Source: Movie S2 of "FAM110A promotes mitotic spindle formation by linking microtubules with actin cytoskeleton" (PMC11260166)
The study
The authors deplete or mutate FAM110A in cultured human cells and use live imaging, fixed-cell microscopy and purified proteins to test what it does in mitosis, in relation to the actin and microtubule cytoskeletons.

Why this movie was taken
It is a control for the depletion experiments. A human RPE1 cell (hTERT-immortalized) stably expressing a GFP-tagged shuttling actin chromobody (sAC-GFP, reports F-actin) was transfected with control siRNA; microtubules are labelled with SiR-Tubulin (SiRTub). Left panel: SiRTub, grey. Middle: sAC-GFP, grey. Right: merge, microtubules magenta and actin green. Single confocal slice (Airyscan), chosen where the nucleus had its largest area. One frame every 25 s; printed clock (min:s) 00:00 to 11:40, 29 frames. According to the methods, filming ran from about 1 min before nuclear envelope breakdown until the metaphase plate formed; the exact breakdown frame is not marked. Scale bar 10 µm.

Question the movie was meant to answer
Where and when do actin and microtubule structures appear and change as this control cell goes through early mitosis, and how do the two relate in space and time?

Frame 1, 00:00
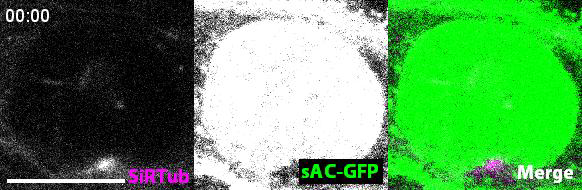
This RPE1 cell is about to hand its chromosomes from a closed nucleus to a microtubule spindle. Two centrosomes nucleate the microtubules, and once the nuclear envelope breaks down, these can reach kinetochores and bring chromosomes to the metaphase plate. Actin is better known for cortical rounding, but other work also finds F-actin around the nucleus and spindle. The experiment asks when and where such actin forms in a cell with normal FAM110A, and how it relates to the microtubules.

The cell appears to be in late prophase, with its envelope still working as a barrier. SiR-Tubulin is largely excluded from the roughly 16 µm nucleus and concentrates in one focus against its edge, most likely a centrosome with its aster; the partner is not evident and may lie outside this slice. Faint tubulin spots and a short streak over the nucleus are probably microtubules in envelope folds or just above or below the plane.

The chromobody fills the nucleus to a sharp border, as expected for a probe that shuttles through nuclear pores and is retained there. This is mostly a probe pool, not evidence of dense nuclear F-actin, and display saturation would hide any filaments within it.

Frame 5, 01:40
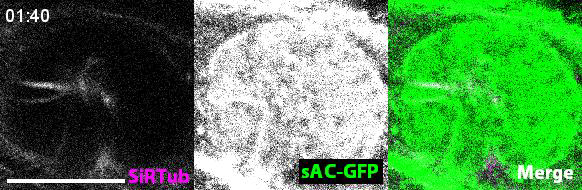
The nucleus is losing its barrier, and nuclear envelope breakdown has probably begun. From about 00:50 the chromobody pool thins progressively while the surrounding cytoplasm stays bright, so the probe is more likely leaking out than bleaching. In other animal cells, nuclear pore disassembly starts at mitotic onset and opens the barrier (PMC8129912). The gradual loss here fits that stage. As the pool drains, dark patches appear inside, probably condensed chromosomes excluding the probe.

With less background, sAC-GFP now shows a thin line along parts of the nuclear border and a curved line within the nuclear outline. These could be F-actin on the envelope and in a fold, either newly assembled or merely unmasked.

The faint tubulin streaks have lengthened and brightened into branched bundles in the same place. Most of the nuclear area remains tubulin-poor, which favours microtubules pressing along an envelope groove over general invasion. The two systems already share one path: the descending limb of the actin curve has a faint tubulin thread running within about 0.4 µm of it. Which came first there is hidden by the draining pool.

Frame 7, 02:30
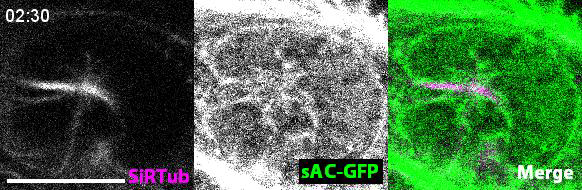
The nucleus has lost most of its chromobody pool, falling from near saturation to a grey close to the cytoplasm just outside. This fits continued loss of the envelope's barrier, and bleaching alone would not explain why the more distant cytoplasm stays bright. The remaining sAC-GFP resolves into a nearly continuous rim and curved lines dividing the interior into rounded, probe-poor compartments, probably occupied by chromosomes. This looks like F-actin on the envelope and its folds, although fading background still makes new assembly hard to separate from unmasking.

Microtubules have consolidated into one thick, arching bundle, with a fainter branch that descends along the limb actin marked at 01:40. Actin lines run inward from the rim on both sides of the bundle. Another continues the arc for several micrometres beyond its tip; it is distinct from 02:05, when tubulin there is barely above background. Actin therefore lies ahead of the microtubules on this path, which could reflect a track for them or simply membrane they have not yet reached. Elsewhere the interior remains tubulin-poor, so microtubules have not yet broadly invaded it in this slice.

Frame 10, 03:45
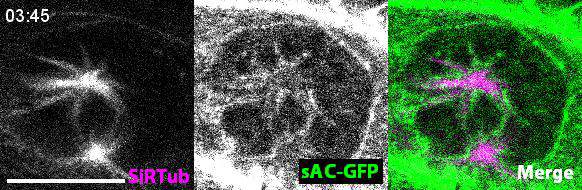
The cell now appears to have two microtubule-organizing poles. The arched bundle has gathered into a focus that sends out several bundles, including a new one by 03:45. Opposite it, the focus seen at the nuclear edge from the start, which had dimmed to about half by 02:30, brightens again about 1 µm further in. Maturing centrosomes nucleating more microtubules would do this, though it may also have drifted back into the slice. A faint microtubule thread already runs from the bundle to this lower focus at 02:55, along the arc that actin had marked since 02:05.

The sAC-GFP rim keeps nearly the same brightness while both its sides darken, so it stands out most around 03:20. That modestly favours real F-actin over leftover probe, without proving new assembly. By 03:45 the rim has faded where the microtubule bundles fan out, but persists on the far side. Microtubule-driven envelope tearing, known from other cells (PMC5974750), could explain this.

Actin curves around a probe-poor compartment between the poles, probably chromosomes, and short spikes project from the upper focus, one coinciding with a microtubule spike. In other work, RPE1 and mouse cells assemble aster-like actin at centrosomes (PMC6520610).

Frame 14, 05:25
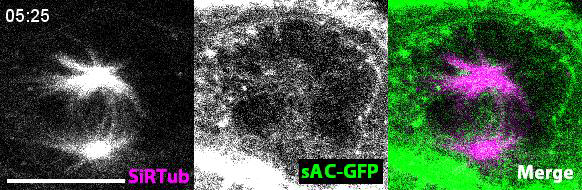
The cell is replacing its nuclear architecture with an early bipolar spindle. Both asters strengthen, the upper one most, and the microtubule links between them, faint until now, become distinct fibres by 05:00 to 05:25. The poles stay about 6 µm apart, so growth and bundling, rather than pole separation, account for most of the change. Chromosomes probably flank this young bridge: sAC-GFP is about twice as high between the poles as in the probe-poor patches on either side and behind the upper pole.

F-actin follows a different course. A line running from pole to pole stays distinct from 04:10 to 04:35, though shorter by then, and is almost lost at 05:00, just as a tubulin fibre on nearly the same path becomes prominent. A faint fibre already accompanied the line at 04:10. The actin is therefore transient and peaks before the strongest microtubule bridge, though this order does not show that it guides the microtubules. The rim also thins, leaving a broken arc on the side farthest from the asters, and puncta appear around it. Disassembly of actin on envelope remnants is likely, although fragments could also have left the slice.

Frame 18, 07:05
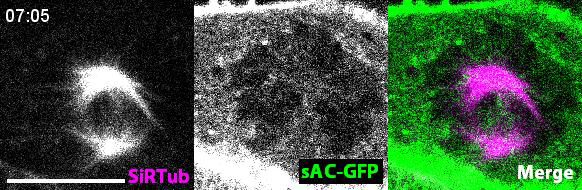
The cell is compacting its two asters into a spindle. The upper aster loses its long bundles on one side, while a bundle on the opposite flank extends and curves toward the lower pole. By 07:05 a dense microtubule crescent faces a smaller cup, still about 6 µm apart. Kinetochore capture and bundling probably stabilize inward microtubules, although swivelling of the array or fibres leaving the slice could contribute. Probe-poor patches, probably chromosomes, lie on both flanks of the pole-to-pole axis and also behind the upper pole, so they surround much of the young spindle.

The actin rim loses its continuity by 05:50 to 06:15, but stretches of arc persist along the old nuclear border nearest the cell edge at 06:40 and 07:05. A thin sAC-GFP line runs from that border toward the upper pole at 06:15, between two probe-poor patches, and is not distinct at 07:05. Another faint streak lies on the axis between the poles at 06:15 and 07:05; both could be F-actin or soluble probe in gaps between chromosomes. The actin-rich cell edge begins to draw in, leaving thin projections resembling retraction fibres, consistent with mitotic rounding.

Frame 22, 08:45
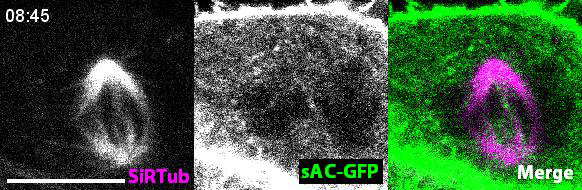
The cell is turning the compact pair of asters into a true spindle. The poles move from about 6 to 7.5 µm apart, mostly after 07:30, while the upper crescent narrows to a cone. The long bundle overshooting on one flank is gone by 07:55, and by 08:45 distinct fibres run between the poles. Sliding of antiparallel microtubules by motors such as kinesin-5, with capture stabilizing inward fibres, would explain this, although the spindle may also be tilting in the slice.

The region behind the upper pole fills with probe, reaching roughly the cytoplasmic level by 08:45, while the flanks stay dark. Chromosomes have therefore probably left the back of the pole and gathered around the mid-spindle, as in the prometaphase ring known from other cells. Microtubule-based transport could do this; contraction of perinuclear actomyosin also reduces chromosomes behind poles in other human cells (PMC13258745).

The axial sAC-GFP line is clearest at 07:55, when it exceeds the surrounding cytoplasm, which favours F-actin. It is weaker at 08:20 and oblique at 08:45, when it is near cytoplasmic level and soluble probe could suffice. Short actin arcs outside the spindle at 07:30 and 08:20 come and go.

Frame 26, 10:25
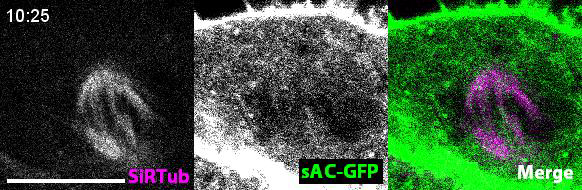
The spindle is now rearranging internally rather than growing. After a peak near 09:10 its length in the slice falls, from about 9 µm tip to tip to 7.6 by 10:25, while fibres between the poles become more distinct. One long bundle reaches almost from pole to pole by 10:00, and by 10:25 an outer bundle splays away from the axis. Kinetochore attachment and bundling probably drive the internal change. The upper pole dims steadily and its cone opens into an arch, whereas the lower pole keeps more of its signal. Bleaching alone would not do that, so the upper pole is probably tilting out of the slice, which would also shorten the spindle's section; lost microtubules or real shortening could contribute.

Probe-poor patches still flank the mid-spindle, consistent with a chromosome ring around it and no obvious closed plate.

The thin axial sAC-GFP line is indistinct at 09:10 but returns from 09:35 to 10:25, beside the central tubulin bundle at 10:00 and 10:25. It only matches the cytoplasmic level, so soluble probe between chromosomes remains a sufficient explanation. Actin outside the spindle is briefer: a short line near the upper pole at 09:10 is gone by 09:35, when faint arcs appear, then fade by 10:00.

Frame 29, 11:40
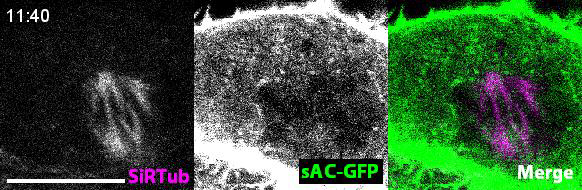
The spindle is consolidating into a narrower set of fibres rather than elongating. The bundle along one flank fades or moves inward, while by 11:15 to 11:40 several nearly parallel fibres span most of the pole-to-pole distance. Its length in the slice settles near 7 µm tip to tip, slightly below that at 10:25. Kinetochore-fibre bundling probably contributes. The upper pole, which had opened into an arch, regains a compact focus from 10:50, favouring tilt over microtubule loss as the reason for its earlier dimming. The splayed bundle's top remains apart from that focus, so pole focusing is incomplete in this slice.

The flanking probe-poor patches merge into one broader zone by 11:15, and the region behind the upper pole stays filled with probe. Chromosomes are perhaps gathering across the spindle, though a plate cannot be confirmed without a chromosome label.

The axial sAC-GFP line is no longer distinct after 10:25, weakening the case for stable spindle F-actin. A short actin arc borders the probe-poor zone at 11:40, outside the microtubules. Thus microtubules persist and reorganize as brief actin structures change around them; a functional link remains untested here.

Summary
As this cell enters mitosis, it dismantles its nuclear barrier and builds a bipolar microtubule spindle, while actin structures form and vanish around it. At 00:00 the nucleus retains the shuttling chromobody and excludes most tubulin. From about 00:50 to 02:30 the chromobody pool drains, probably as nuclear envelope breakdown begins. A rim and internal curves of sAC-GFP emerge, likely F-actin on the envelope and its folds; the rim stands out most around 03:20.

By 03:45 two asters are evident. A faint microtubule thread links them from 02:55 and distinct fibres by 05:00–05:25, as the actin rim breaks up; it is discontinuous by 06:15, though arcs persist near the cell edge. The asters compact by 07:05, and the poles separate from about 6 to nearly 8 µm by 09:10. The spindle then shortens in the slice, probably by tilting, and nearly parallel fibres span it at 11:15–11:40. Between 07:05 and 08:45 the probe-poor zone clears from behind the upper pole and remains around the mid-spindle, suggesting that chromosomes gather there. Meanwhile the cell edge draws in, consistent with rounding. Chromosomes are unlabelled, and a metaphase plate is not confirmed.

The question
The movie answers this partly. It shows clearly that actin is transient and mostly peripheral, whereas microtubules persist and reorganize into the spindle. Perinuclear actin is clearest at 02:30–03:45 and is reduced to a broken arc by 05:25. Twice actin is prominent before microtubules on nearly the same path: an arc beyond the bundle tip at 02:05, reached by tubulin at 02:55, and a pole-to-pole line at 04:10–04:35, before the strongest microtubule bridge at 05:00. This fits reports that actin filaments precede kinetochore fibres (PMC6520610), but guidance is untested. An axial line, seen on and off from 06:15 to 10:25, exceeds the cytoplasm only at 07:55; later it could be soluble probe. The saturated nucleus hides when actin first forms, and one slice misses out-of-plane structures.

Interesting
The perinuclear actin rim is lost unevenly. It fades beside the microtubule bundles at 03:45 but remains opposite the asters at 05:25. Microtubules may tear or clear actin-bearing envelope remnants; moderate confidence in the pattern, low in the cause. Imaging lamin and actin in three dimensions, with and without nocodazole or dynein inhibition, would test this.

The nucleus loses chromobody while much of its interior remains tubulin-poor, through 03:45. Permeability may rise for small proteins before microtubules can invade widely. I am fairly confident in the order, less in the reason, since SiR-Tubulin mainly reports polymer. Inert fluorescent dextrans of several sizes with a nuclear-pore marker would separate leakiness from slow microtubule growth.

The space behind the upper pole loses its probe-poor patches from 07:05 to 08:45, as the poles move apart. Chromosomes may be carried forward by microtubule motors, or swept there by contracting actomyosin on envelope remnants, as in other human cells (PMC6634967); good confidence in the clearing, low in the cause. A chromosome label in three dimensions, with local myosin II or CENP-E inhibition, would distinguish these.

